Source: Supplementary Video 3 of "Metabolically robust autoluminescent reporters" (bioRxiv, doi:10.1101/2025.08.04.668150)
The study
The authors engineer plants that make their own luciferin and light through the fungal bioluminescence pathway. Two luciferases that share this substrate but emit different colours are co-expressed, one from a promoter of interest and one from a constitutive promoter, and the authors test the colour ratio as a readout of promoter activity.

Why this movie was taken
It is the buffer (mock) control for a companion movie of plants infiltrated with Pseudomonas savastanoi. Transgenic Arabidopsis thaliana carry pORCA3-Luz533 (green, jasmonic-acid-sensitive promoter) and pMinSyn108-Luz593 (red-shifted, constitutive reference). Left: luminescence at 520 nm. Middle: luminescence at 580 nm (colour bar 0-600, units not given). Right: ratio 520/580 (colour bar 0-1). Colours are false colour. White arrows in the ratio panel are not explained; they may mark infiltrated leaves. The printed clock runs from 0 to 210 min over 11 frames, whereas the caption says 76 hours; this mismatch is unresolved. No scale bar is visible.

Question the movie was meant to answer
After buffer infiltration, how do luminescence in each channel and the 520/580 ratio behave over time and across the plant?

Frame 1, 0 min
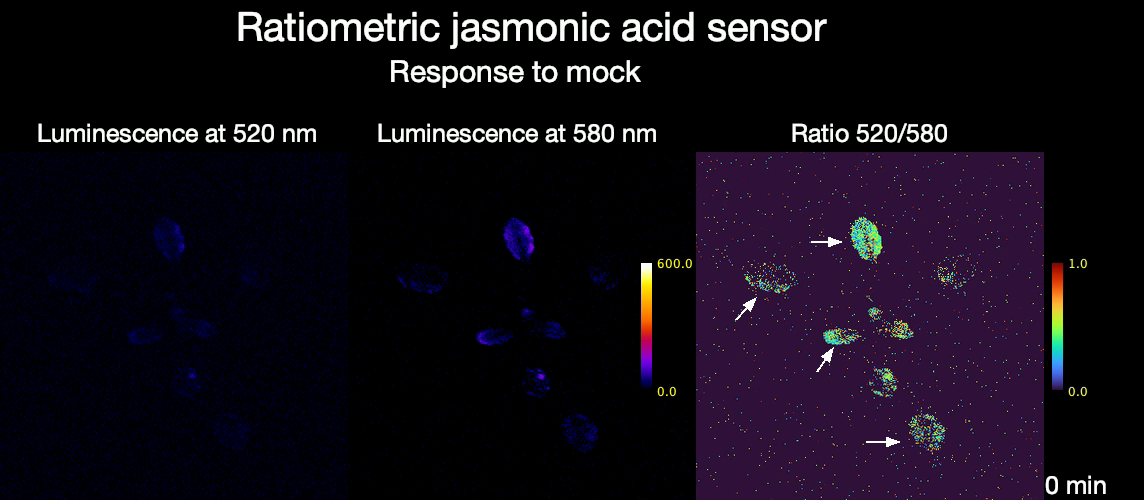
This Arabidopsis rosette makes its own light: in the fungal pathway, leaf cells convert caffeic acid through hispidin to a luciferin, which luciferase oxidises with oxygen. Two luciferases draw on that one substrate pool. Luz593, driven by constitutive pMinSyn108, reports mainly the cells' luciferin supply and general expression capacity. Luz533 also follows pORCA3, which jasmonate should activate; in known jasmonate signalling, JA-Ile binding to COI1 leads to JAZ repressor destruction and frees MYC-type activators. Dividing 520 by 580 should cancel shared changes in substrate, leaving promoter activity. Buffer infiltration tests what handling and flooding the leaf do without bacteria, which matters because mechanical damage can itself raise jasmonate.

At the start, the plant glows weakly and unevenly. Luz593 light is strongest along one margin of one outer leaf, at the tip of a smaller leaf and in a spot on another blade, while other blades barely emit. Local precursor supply, oxygen, leaf age or residual fluid could each cause this. Luz533 light is fainter in the same places, so pORCA3 shows no strong activation. The brighter leaves have low-to-middle ratios; in dim blades the speckled ratio is mostly photon noise. The arrowed leaves, possibly the infiltrated ones, include both bright and dim blades, with no common ratio signature yet.

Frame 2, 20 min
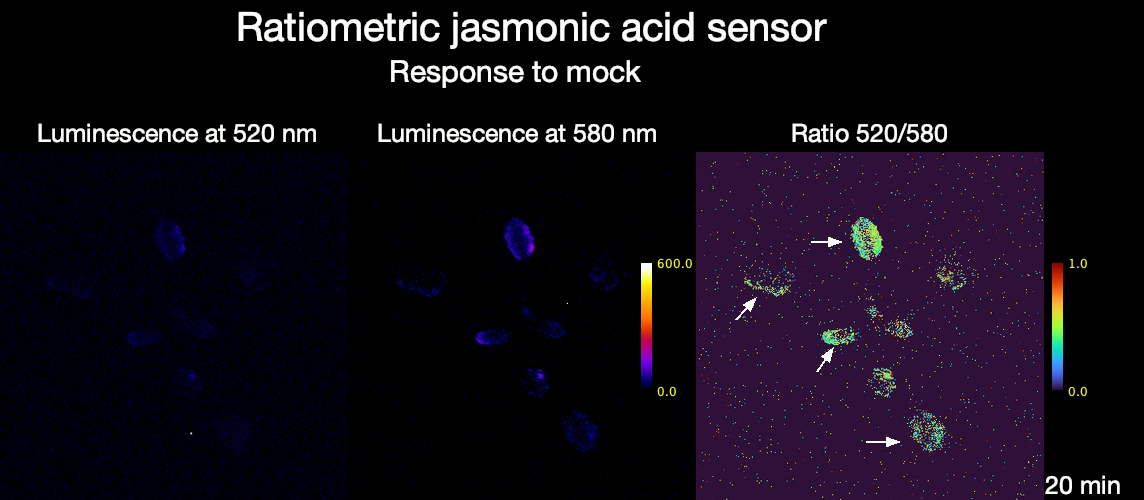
The rosette mostly holds or slightly loses light, and its cells show no convincing jasmonate-type activation: Luz533 light stays faint, and the better-lit leaves keep low-to-middle ratios. If the clock is right, 20 min is also short for pORCA3 to be induced and new luciferase to accumulate, so this does not yet rule out a response to handling.

Cells at the bright margin of the upper outer leaf are the exception: their Luz593 light rises by roughly a fifth while the rest of that blade dims. Luciferin or oxygen is therefore probably rising at one place rather than across the leaf. The young tissue at the rosette centre and the small leaf beside it also dim slightly. In the arrowed leaf to the side of the upper one, emission thins across the blade and remains mainly along the lower edge, which sits slightly lower. The leaf may have tilted or lost substrate there; its sparse ratio cannot decide. The lowest leaf gains only a little, so no plant-wide rise in light has begun.

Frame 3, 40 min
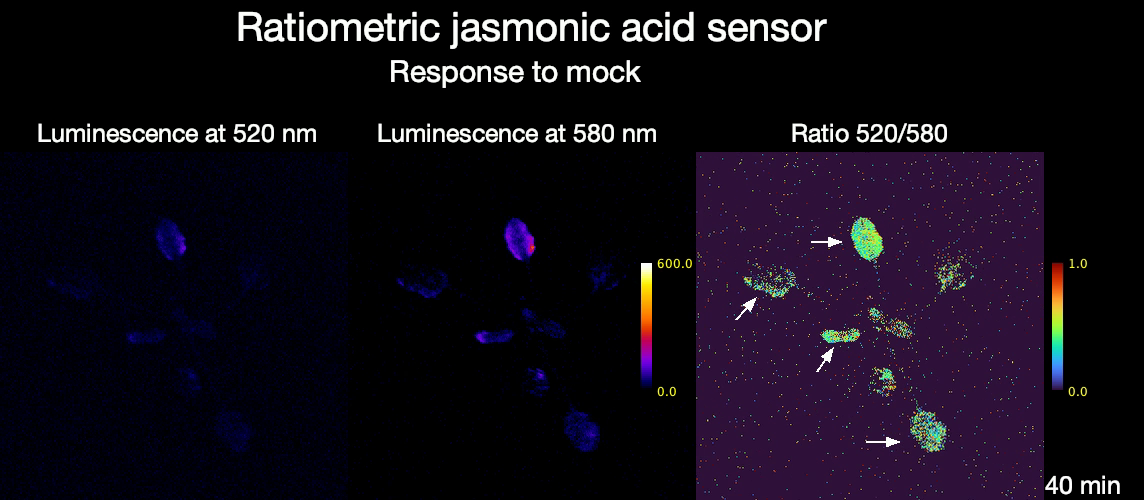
The arrowed leaves are now making more light, while their promoter balance barely shifts. Luz593 emission about doubles in the upper blade, most sharply at its bright margin, and the dim left and lowest leaves also more than double; the small side leaf gains less than half. Luz533 rises with it in the upper leaf, where the ratio stays in the middle range and simply fills in as more photons are counted. Cells there have probably gained luciferin or oxygen, which both luciferases share, rather than selectively activating pORCA3.

Most unarrowed leaves change much less, although the dim far leaf also gains. If the arrows mark infiltrated leaves, the main response is local: buffer draining from the air spaces could restore oxygen, or handling could increase caffeic acid supply. In related Nicotiana plants with a constitutive luciferase, infiltration sites also brighten quickly, probably through phenylpropanoid metabolism (PMC13376918). The margin hotspot may thus be a bruise, though no injury is visible. The left leaf now emits across its blade above its starting level, so its earlier thinning was not lasting substrate loss.

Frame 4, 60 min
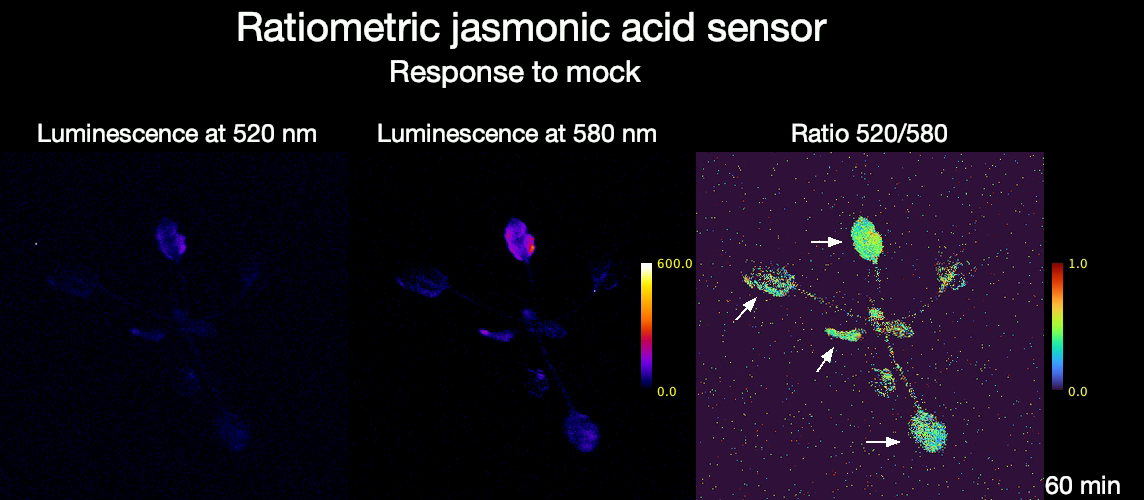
The plant's light output is now rising beyond the arrowed blades. Petioles emit faint Luz593 light back to the rosette centre, most clearly from the lowest and left arrowed leaves, and the centre itself about doubles. The unarrowed leaf on the opposite side also shows a broken trace of its petiole, with what look like a midrib and branching veins brighter than the tissue between. This weakens my earlier reading of a strictly local response: a broader increase in luciferin supply now seems likely. Caffeic acid is a lignin intermediate and its availability limits autoluminescence (PMC11663563), so lignifying vascular tissue may be well supplied, although thicker tissue would also stack more emitting cells. Transport from the blades is possible, but no moving front is visible.

The upper leaf brightens further in both channels, and its hotspot margin is now notched, as if the blade were folding or buckling there. Its ratio is slightly higher just inside the notch than at the hotspot itself, perhaps mild, wound-related pORCA3 activity or an effect of folding. The lowest leaf stays low-to-middle, and shared substrate still explains most of the gain. The small arrowed leaf looks narrower and brighter at its tip without gaining total light; it has probably turned edge-on, stacking emitting tissue along the line of sight.

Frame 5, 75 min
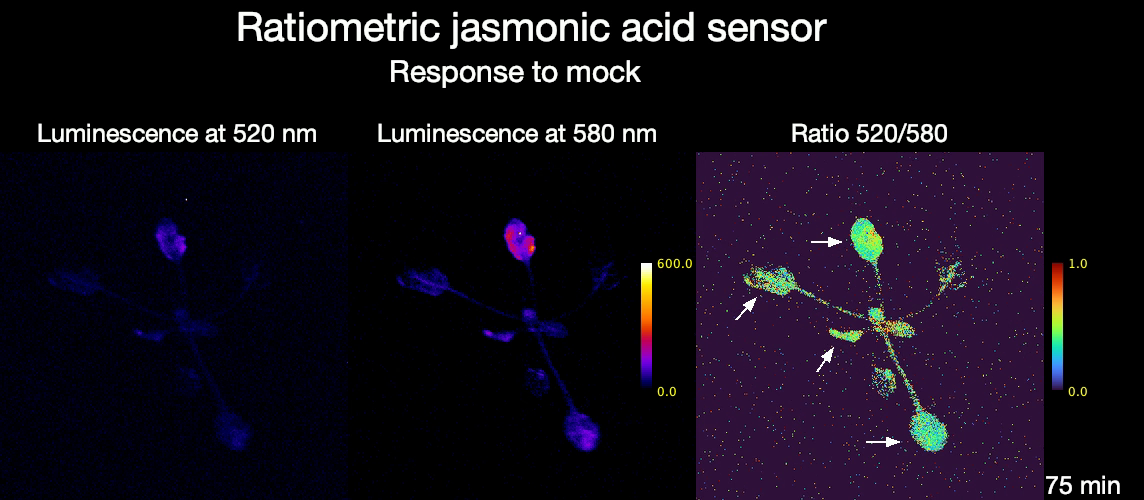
The plant's rise in light now clearly runs along its petioles. Those of the lowest and left arrowed leaves emit nearly continuous Luz593 light to the rosette centre. The far unarrowed leaf keeps its vein-like pattern and its petiole is easier to trace, but its blade gains no light. This supports vascular tissue as a favoured site of luciferin supply, probably through its phenylpropanoid metabolism, although thicker tissue along veins would also stack more emitting cells. The lowest leaf's petiole brightens about threefold at both its blade end and its centre end within this interval, so the frames show no direction of transport. The young central tissue also keeps gaining, without being arrowed.

The upper arrowed leaf gains most in absolute terms: Luz593 strengthens on both sides of the blade while its middle lags, and Luz533 rises too. Its ratio stays mid-range except for a patch beside the margin notch, inward and tipward of the hotspot, where it reaches about 0.53. Handling may have mildly induced pORCA3 there; altered light absorption in folded or damaged tissue could mimic this. The hotspot itself has an ordinary ratio, so bright light and a high ratio mark different cells. The lowest leaf brightens at an unchanged ratio near 0.39, so more light there does not mean jasmonate activation.

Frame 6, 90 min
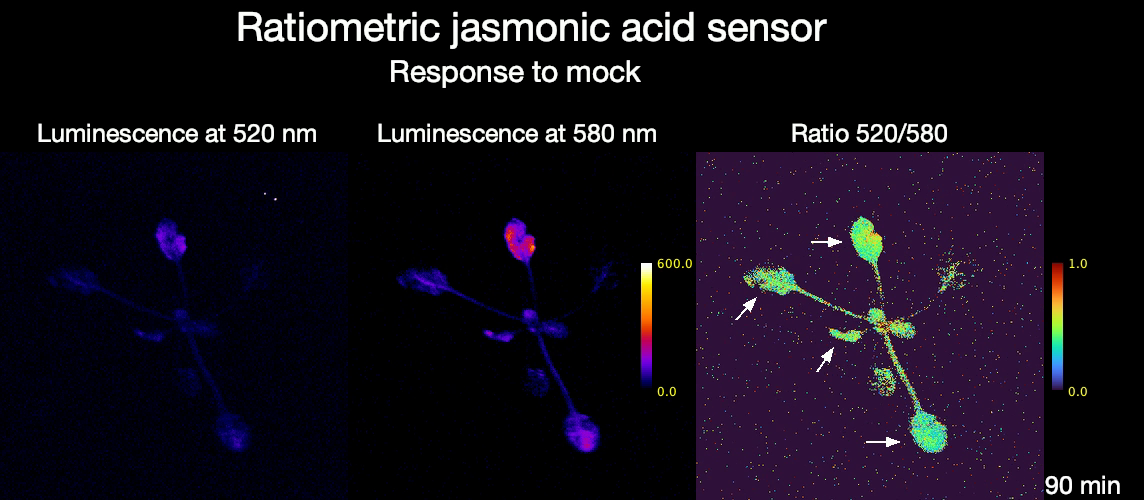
The arrowed leaves keep raising light output, but their tissues do so in different patterns. In the left leaf, Luz593 light sharpens into a continuous midrib that runs into a brighter petiole, supporting luciferin supply along the vascular strand. In the upper leaf the flank opposite the hotspot and the blade base gain most, while the middle stays dimmer; the lowest leaf brightens most in its outer half. My vascular explanation therefore covers petioles and some veins, not the whole response: blade cells in these leaves are probably also gaining luciferin or oxygen. The young central leaf and the small unarrowed leaf beside it gain as well, whereas the far unarrowed leaf slips back, so the rise is neither confined to arrowed leaves nor uniform.

Luz533 rises alongside, and the ratio stays mid-range in most of the upper leaf and low-to-middle in the lowest, so pORCA3 shows no broad activation. The patch beside the upper leaf's notch is different: its ratio rises to about 0.57 and it occupies more of the adjoining blade, although Luz593 there is no brighter than around it. Cells near the notch may be increasing pORCA3 activity after handling; changed light absorption in folded tissue remains possible. The rosette junction also has a high ratio, near 0.6, from its first well-lit frames, which could be basal pORCA3 activity or an optical property of stacked stem tissue.

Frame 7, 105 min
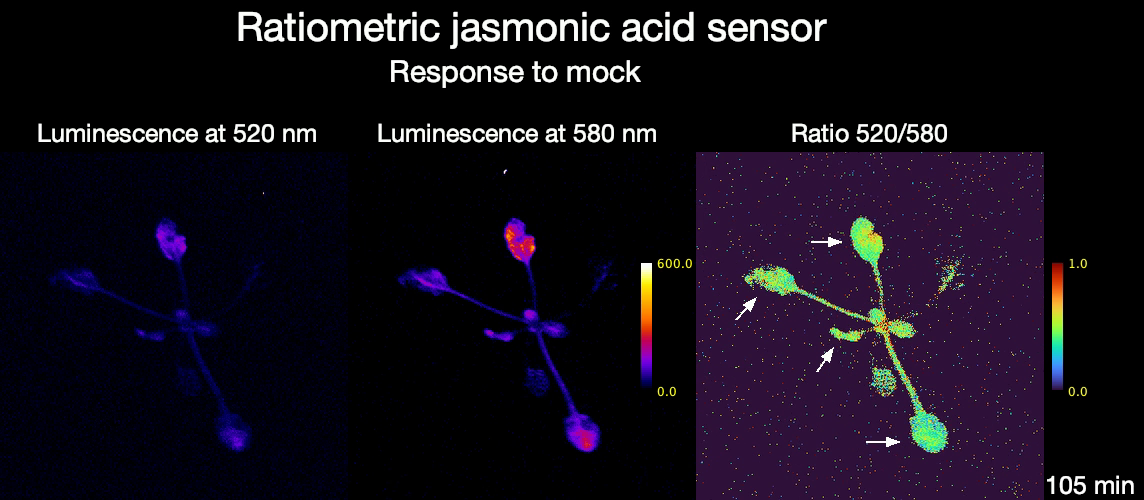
The rosette keeps raising its luciferin-limited output in arrowed and unarrowed tissue alike. Luz593 light strengthens across the basal half of the upper blade, in the outer half of the lowest leaf, and along the left leaf's midrib and petiole; the upper leaf's petiole more than doubles and now glows continuously to the centre. The young central leaf continues its rise, the small leaf beside it gains about half as much again, and the dim inner leaf above the lowest one also brightens, so the gain is not confined to presumed infiltrated tissue. Developing leaves probably have ample phenylpropanoid precursor. The far unarrowed leaf holds its faint axis and petiole without gaining.

Luz533 rises slightly faster than Luz593 in some arrowed leaves, so the upper, left and side leaves edge up in ratio, while the lowest stays low-to-middle. The upper leaf's high-ratio patch continues to grow: it reaches about 0.60 beside the notch, and the area above 0.55 grows to about a seventh of the blade. Its Luz593 is still below that of the flanks, so the patch is not simply the brightest tissue. This fits spreading local pORCA3 activity after handling, although blade folding could contribute. The junction's ratio stays near 0.6 and is too consistent across many pixels to be photon noise, but its steadiness argues against new induction.

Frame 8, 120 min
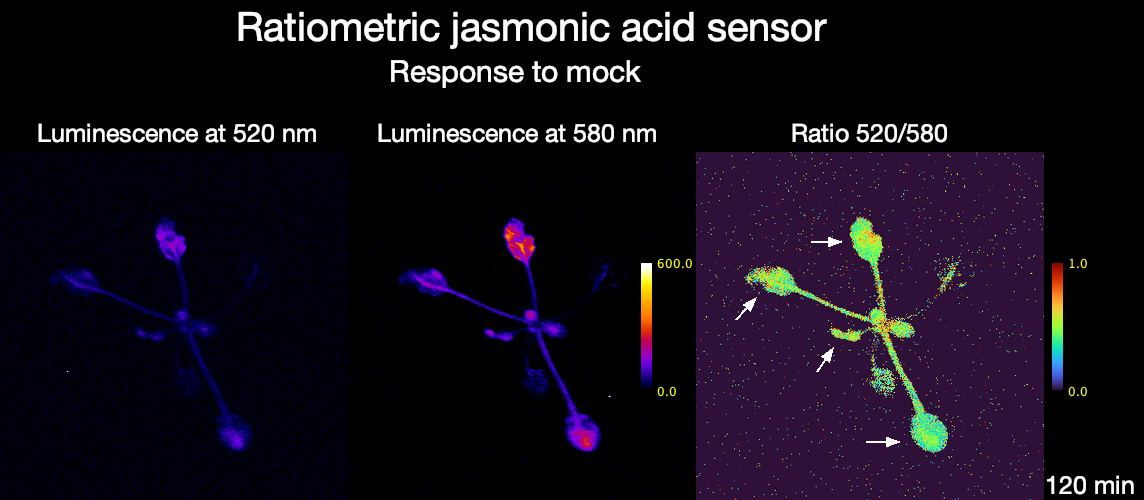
The plant is still gaining luciferin-limited light, but the gain has moved from its blades to its petioles, the left leaf and youngest tissue. Luz593 nearly doubles along the upper leaf's petiole, rises by about a third in the left petiole and increases in the young central leaf, while the upper blade's total is flat and the lowest blade adds only a few per cent. Within the upper blade, light shifts: the margin hotspot weakens slightly while a forked streak forms in the basal half, roughly in line with the petiole. This is probably the midrib with a branching vein, as in the left leaf, though a fold could stack emitting cells there. The inner unarrowed leaf's petiole becomes traceable for the first time. Precursor may be plentiful along lignifying strands and in growing tissue while mature blades approach a balance between luciferin synthesis and use.

The lowest leaf stays low-to-middle in ratio. The upper leaf's patch beside the notch keeps strengthening, to about 0.63, and covers more blade. With its total Luz593 steady, this is a change in the balance of the two luciferases, as expected for mild local pORCA3 activity, rather than more shared substrate. The rest of the rosette shows only a slight upward drift, so two clock hours of mock treatment have brought no broad, strong jasmonate-type response.

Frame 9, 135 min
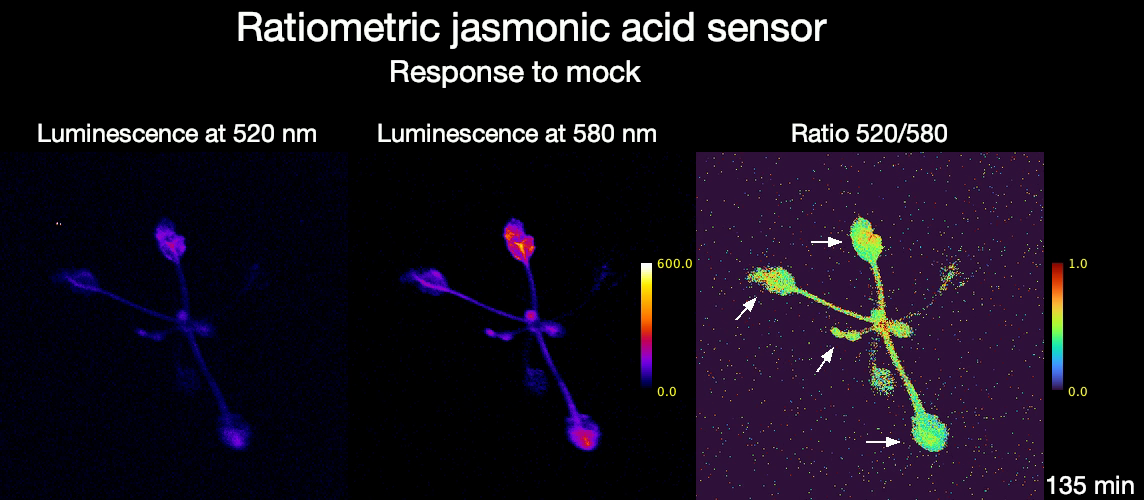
The plant's rise in light has levelled off, with small gains left only in a few tissues. The young leaf at the rosette centre gains a little more Luz593 light and the upper petiole brightens slightly, while the left and lowest blades slip and the upper blade holds its total. Inside that blade the forked basal streak sharpens as the margin hotspot weakens, so emission is being redistributed rather than added. The mature blades may be nearing a balance between luciferin synthesis and consumption, although an oxygen limit would look the same. The young leaf's ratio stays mid-range as it brightens, which fits growing cells with more precursor or greater general expression, not selective pORCA3 activation.

The rosette junction just below it keeps a clearly higher ratio, near 0.63. It has hardly changed since it was first well lit, so it looks like a standing property of that tissue rather than a response. The upper leaf's patch beside the notch holds near 0.64 and covers about a fifth of the blade above 0.55. The upper petiole also moves toward a higher ratio, though it is thin and dim. Mild local pORCA3 activity therefore remains likely in the notched leaf. The lowest leaf stays low-to-middle, so mock treatment still causes no plant-wide jasmonate-type response.

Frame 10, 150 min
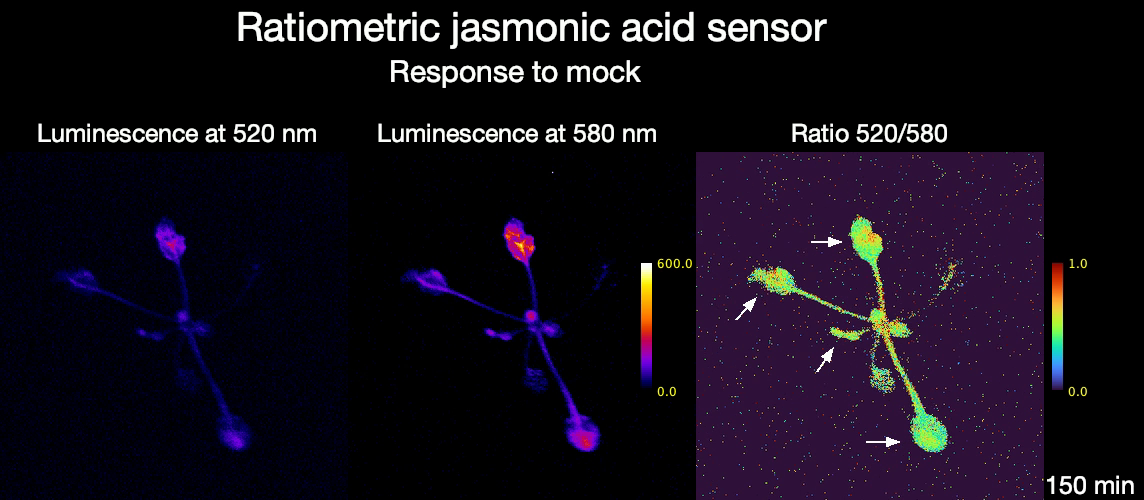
The plant has passed its peak, and its tissues begin to diverge. The upper and lowest blades and the young central leaf hold their Luz593 light, but the left leaf loses about a tenth, the small leaf beside the centre about a fifth, and the upper petiole about a sixth. The left petiole dims mainly in its stretch nearest the centre and the far unarrowed leaf fades further, while the lowest petiole stays lit with a small loss. Luciferin supply is probably falling first in these tissues; leaf movement or an oxygen limit could also contribute. Within the upper blade the basal streak still brightens and the flank dims, so a steady total hides local change.

The ratio does not fall with the light. The upper leaf's patch stays near 0.65 and spreads, with about a quarter of the blade now above 0.55. The left leaf drifts up to about 0.5 as it dims, and most of the lowest leaf remains low-to-middle at about 0.43. Luz533 is thus being kept up slightly better than Luz593, strongly only beside the notch. Mild local pORCA3 activity explains the patch best so far, while a small drift elsewhere could reflect weak handling-induced jasmonate or different turnover of the two luciferases. The far leaf emits too little for its high-ratio speckle to indicate jasmonate.

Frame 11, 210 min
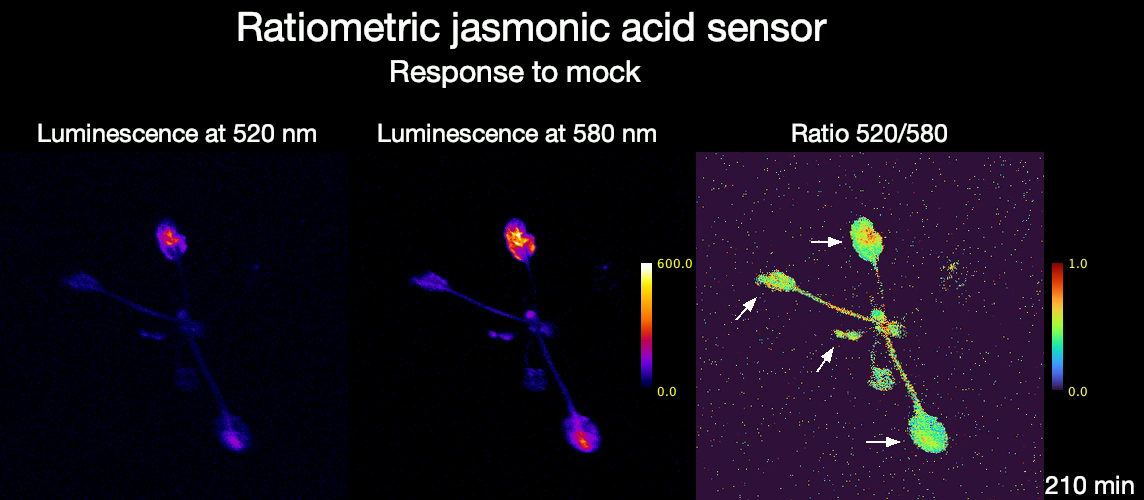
The rosette has redistributed its light output over this longer clock interval: the upper and lowest arrowed blades gain while petioles and most other leaves lose. Luz593 light rises by about a fifth in the upper leaf, concentrated in star-like patches in the middle of the blade, and in the outer half of the lowest leaf. The upper petiole nearly disappears, the lowest petiole loses about half its light, the left leaf and its midrib fade, and the young central leaf dims by about two-fifths. Luciferin is probably made and used locally, with precursor supply or oxygen now favouring two blades; export from the petioles is possible, but no movement is visible. The forked streak has given way to patches farther out, which weakens my midrib reading and favours local or folded tissue.

The new upper-leaf brightness lies at the high-ratio patch beside the notch. The patch averages about 0.68, and tissue above 0.6 expands from about a seventh to nearly a quarter of the blade, so Luz533 gains more than Luz593 where both are bright. This is the strongest sign of local pORCA3 activity, perhaps from handling, though folding could still alter the colour balance. The lowest blade stays low-to-middle. The left and lowest petioles shift to about 0.6 as they dim, with few photons to judge by. The inner unarrowed leaf keeps its ratio, so mock treatment changes brightness substantially without plant-wide jasmonate-type activation.

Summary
These Arabidopsis cells convert caffeic acid through hispidin to a fungal luciferin, which two luciferases oxidise. Constitutive Luz593 reports mainly substrate, oxygen and expression capacity, while Luz533 also follows pORCA3, so their ratio should isolate jasmonate-type promoter activity. At 0 min the leaves glowed weakly and unevenly. From 40 to 60 min the arrowed blades brightened, led by a margin hotspot in the upper leaf, and petioles became traceable, including the far unarrowed leaf's. By 75 to 120 min, petioles, the left leaf's midrib and the young central leaf glowed more strongly, and whole-plant Luz593 light peaked near 120 min at about five times its start. Some leaves and petioles were dimming by 150 min. By 210 min the upper and lowest blades had gained again, whereas petioles, the left leaf and the young leaf had dimmed. Luz533 mostly followed Luz593, probably because both draw on one luciferin pool. The main exception was a patch beside a notch that formed in the upper leaf's margin: its ratio rose from about 0.50 at 60 min to 0.68 at 210 min and it spread steadily from 75 min.

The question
The movie answers this partly. Both channels rise several-fold after mock treatment, but neither evenly nor steadily (0, 60, 120 and 210 min). The ratio changes much less: in well-lit tissue the lowest leaf goes from about 0.38 to 0.43, the upper from 0.41 to 0.49, the left and side leaves from about 0.39 to 0.50, while the inner unarrowed leaf stays near 0.42 to 0.47. Buffer therefore causes no strong plant-wide pORCA3 activation, but a growing local effect in one leaf is likely. In the companion plant with Pseudomonas, the strongest arrowed leaf reaches about 0.9 across its blade and unarrowed leaves stay near 0.4; its other arrowed leaves reach only 0.5 to 0.6, so the mock patch overlaps weaker infected tissue. Jasmonate-reporting Nicotiana has responded to wounding itself (PMC13376918), which makes handling a reasonable cause. Early ratios in dim tissue are noisy. One plant, unexplained arrows and no untreated plant prevent attributing the changes to buffer, and the 210 min versus 76 h mismatch leaves their speed unknown.

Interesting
1. The upper leaf's high-ratio patch sits beside the notch, not at the bright margin hotspot, whose ratio stays ordinary. It grew while total light was level (105 to 150 min), so substrate alone does not explain it. Handling may have induced jasmonate locally, though light absorption in folded or damaged tissue could mimic this. The patch and its spread are fairly certain, their cause is not. Infiltrate a jasmonate-insensitive *coi1* line, and a control carrying both luciferases under constitutive promoters.

2. Petioles and the left midrib light up, then fade, the upper petiole almost completely. Vascular phenylpropanoid metabolism may supply caffeic acid, or thicker tissue may stack emitting cells. I am confident of the pattern, but no transport is visible. Feed caffeic acid or luciferin, section the petioles to map luciferase, and block one petiole.

3. The rosette junction keeps a ratio near 0.6 from its first well-lit frames, while the companion's centre stays near 0.5. Basal pORCA3 activity or stacked tissue could explain this, and I have low confidence in either. Image untreated plants with leaf angle tracked, and measure both luciferase transcripts and jasmonate in the junction.

